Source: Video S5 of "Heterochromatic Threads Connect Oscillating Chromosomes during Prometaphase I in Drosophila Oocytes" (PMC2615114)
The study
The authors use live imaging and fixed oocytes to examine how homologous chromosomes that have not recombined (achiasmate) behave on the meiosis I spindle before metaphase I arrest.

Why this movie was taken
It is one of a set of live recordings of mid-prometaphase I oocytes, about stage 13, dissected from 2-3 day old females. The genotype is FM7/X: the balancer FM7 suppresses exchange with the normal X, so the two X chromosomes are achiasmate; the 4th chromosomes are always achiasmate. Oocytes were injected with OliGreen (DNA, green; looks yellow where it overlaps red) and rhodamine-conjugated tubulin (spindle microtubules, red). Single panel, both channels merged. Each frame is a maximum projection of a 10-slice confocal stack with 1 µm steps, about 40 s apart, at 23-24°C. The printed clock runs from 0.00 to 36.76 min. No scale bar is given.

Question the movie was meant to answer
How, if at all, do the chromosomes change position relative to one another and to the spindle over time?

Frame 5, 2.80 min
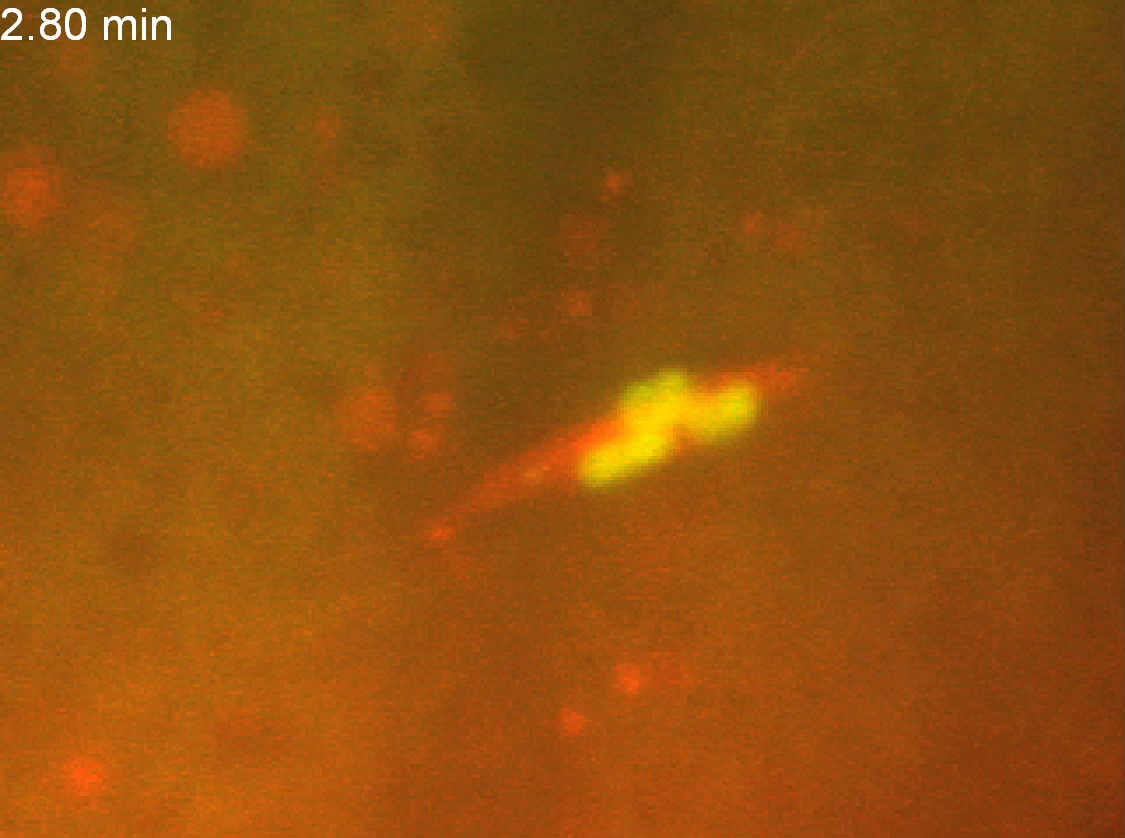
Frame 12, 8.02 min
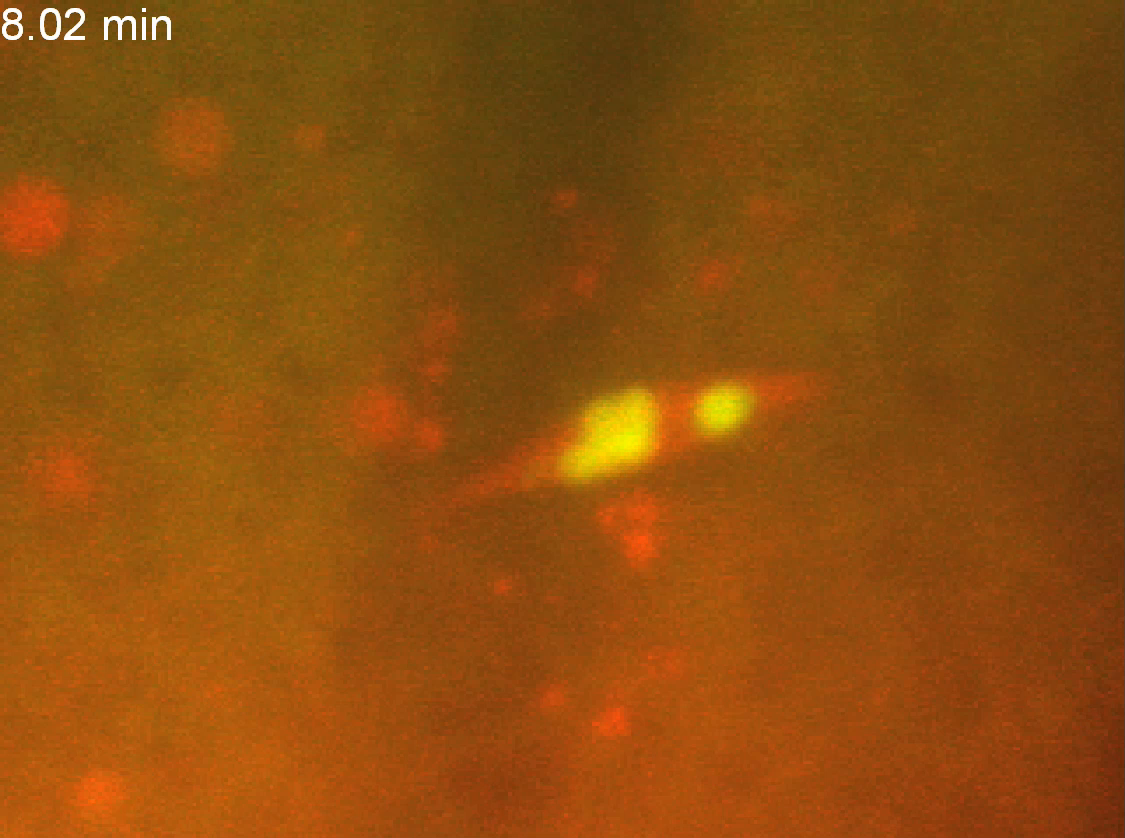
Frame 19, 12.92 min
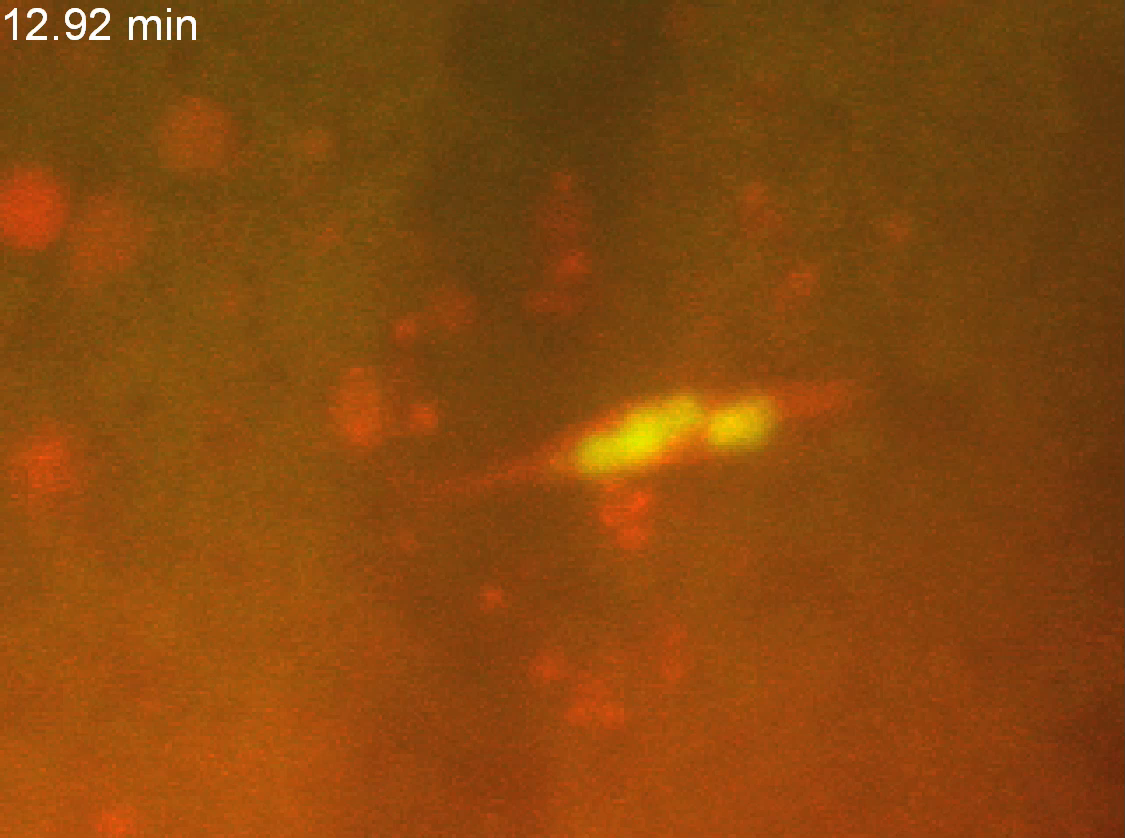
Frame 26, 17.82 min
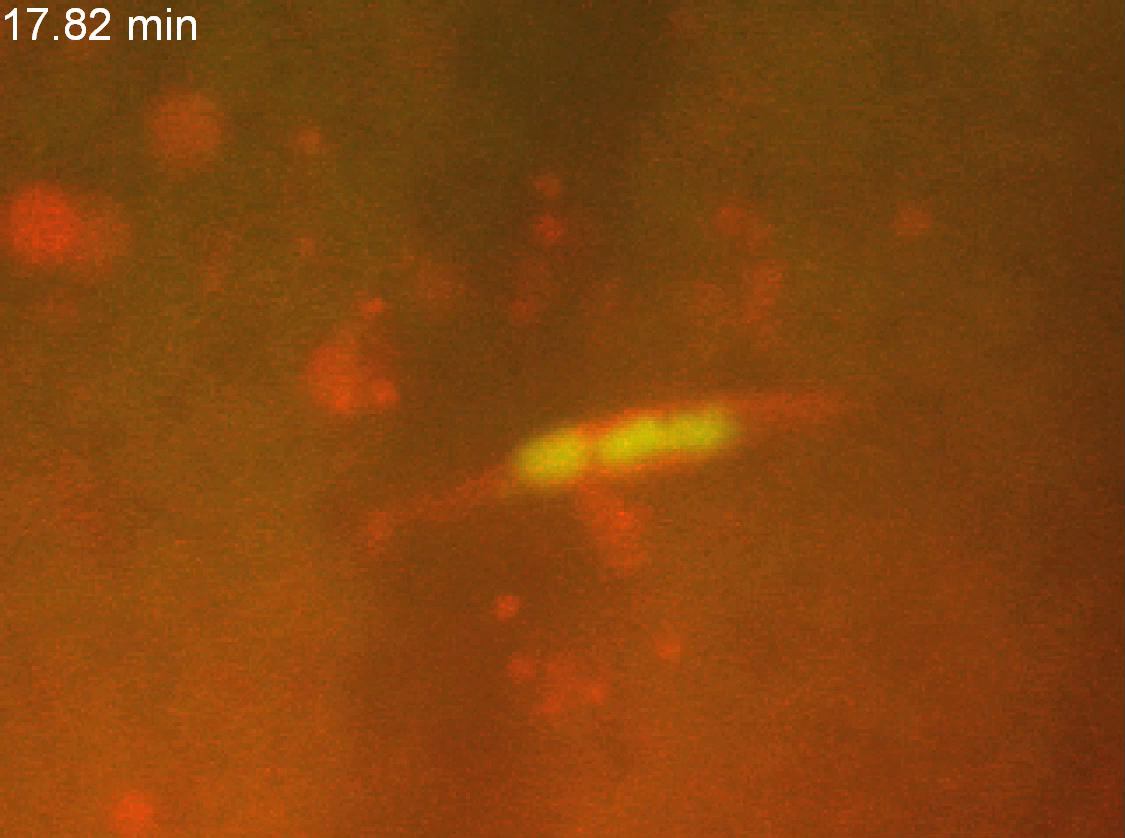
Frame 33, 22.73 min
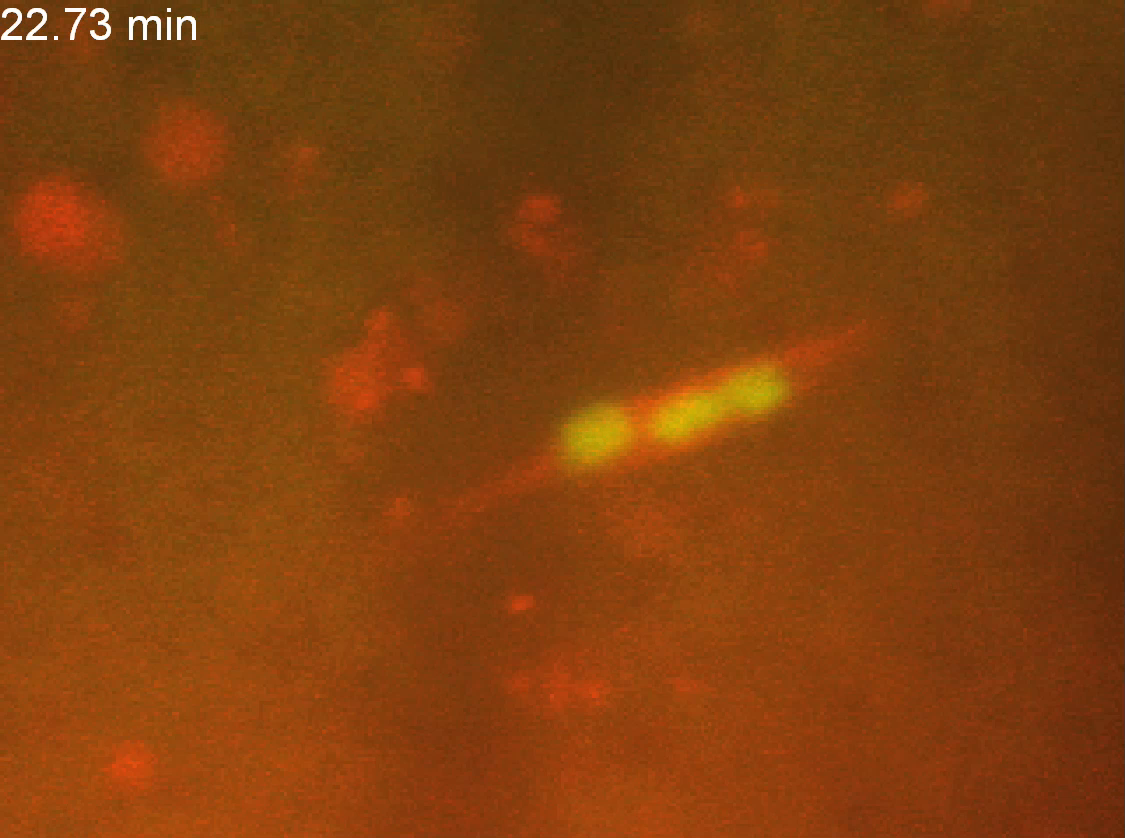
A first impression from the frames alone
The main mass is compact while the body is away and stretches toward it as the gap closes. Seen: the remaining chromosomes form a compact ovoid while the gap is open (about frames 9-15). From about frame 17 they become a slim chain whose near end advances toward the detached body, and this closes most of the gap. The body itself moves back little. Inference: the mass may be coupled to the body, for example by an unresolved chromatin tether or shared microtubule bundles. If the body were simply pushed home by Nod, the mass would not need to deform. Chromatin threads between such partners are known from other work but are not visible here. A coincidental autosome rearrangement is the main alternative.

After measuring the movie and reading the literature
Autosome pairs slide apart as X pair returns
In one fly egg cell the main chromosome clump lengthens as the stray X pair comes back, most likely because its two large chromosome pairs slide past one another, a behaviour the authors already report as autosome slippage; a pull between clump and Xs was not shown.

What could not be tested comes first: there are no 3D stacks, chromosome labels, thread markers or laser cuts, so chromosome identity is inferred and no force is shown.

In an oocyte whose two X chromosomes have not recombined, the X pair moves out along the spindle and later returns. The first reader saw the autosome mass stretch toward it as the gap closes and suggested a tether.

The shape change is real in this oocyte (1 of 1 closure). In the DNA-only version of the recording the mass is 104-119 px long while the gap is open and 134 px in frame 18, when the gap falls from 33 to 10 px. In that single step about 70% of closure is mass advance. Over the whole event, however, the body's outer edge retreats 36 px and the centre distance falls 34 px, so the body does not stay still.

What stretches? By frames 28-35 the chain resolves into three bodies with about 36, 36 and 28% of DNA signal. I checked this measure in Video S7, where the paper identifies the Xs: single Xs hold 12-17%, the rejoined X pair 24-27% and the autosomes together 70-72%. So the left body here is too large for one X. The likeliest reading is that the mass is chromosomes 2 and 3, sliding from side by side to end to end. One mismatch: the autosome shares are equal here but about 42 and 32% in Video S7, so the measure is rough.

A tether is not supported. Gap signal does not exceed the blur tails of the two bodies, although a very thin thread would escape. Lengthening continues to about 170 px after closure. In Video S7 closure occurs with mass length unchanged (119 to 114 px), and in Video S4 the mass looks ovoid by eye. Thus 0 of 2 other oocytes with a clear return repeat the stretch. Evidence the other way: mass spread follows gap depth in this movie (Spearman 0.85), but in one oocyte over time, and not in Video S7 (0.07).

The source paper reports that autosomes 'slip' past each other in 11 of 16 such oocytes, shows it in Figure 4G, and calls it secondary to X movement. It also proposes that threads help bring Xs home. What remains unreported is the timing: sliding starts as the Xs return, although slippage was typically not seen with Xs at the midzone. That is one oocyte with no known cause. I score it low.

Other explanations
(1) Mass pulled toward the body by an unseen thread or shared microtubules: about 7%. For: 70% of one step is mass advance; in this movie mass spread and valley depth correlate (Spearman 0.85, 31 autocorrelated frames, one oocyte); threads exist in fixed oocytes. Against: no gap signal above blur tails; lengthening continues about 35-40 px after closure; in Video S7 the gap closes 24 to 0 px with the mass at 119 to 114 px and centre distance 113 to 85 px, and the same correlation is 0.07. Thin threads or microtubules stay untested.
(2) Rotation or tilt as main cause: about 5%. For: the mass axis turns from about -41 degrees (frame 11) to -31 (frame 18); only projections exist. Against: the mass's own long axis grows while its width falls, and it resolves into separate bodies.
(3) One X leaves the pair and crosses left in frames 21-26: about 3%. Against: left body 0.35-0.37, right body still 0.27-0.29 in later three-body frames, single Xs 0.12-0.17. Frames 21-27 themselves do not split cleanly. A single-X-sized tip at each end is visible only by eye by frames 50-53.
In Figure S2 an oocyte lacking Nod's ejection force also shows elongated or offset autosomes with Xs away (stills of 1 oocyte), so the reader's argument that the mass need not deform without a tether is weak.

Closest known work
PMC2615114 (source, opened): nearest; same phenomenon named autosome slippage, plus the tether proposal. What is left as new is only the timing in this one oocyte: sliding starts as the X pair returns. PMC2631148 (opened, passages): perspective on threads and tension; no slippage found. PMC4321026 (opened, passages): threads between heterologs; 2 oocytes with the major autosomes in separate masses; fixed cells. PMC4207608 (opened, passages): Top2 RNAi blocks separation of heterochromatin; no slippage found. PMC7202005: search result only, not opened.

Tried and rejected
Saturation, bleaching, splice and drift artefacts: rejected. Spindle ends as reference: too noisy. First drift script failed. Correlation of mass spread with gap valley as coupling evidence: 0.85 here, 0.07 in Video S7, -0.21 in Video S4; correlation of mass spread with centre distance 0.19 here, -0.04 in S7 and 0.59 in S4 (p=0.017). The S4 numbers are not relied on, since its split jumps when bodies touch (mass length 110-218 px); its mass was judged by eye. An earlier gap reading of 2-10 levels in most open frames used a different channel, smoothing and background from a check (12-26 levels); the tail-corrected test in a check replaces it. Video S11: Xs rejoin each other but do not return to the mass. Video S2: small X excursions, no closure measured.

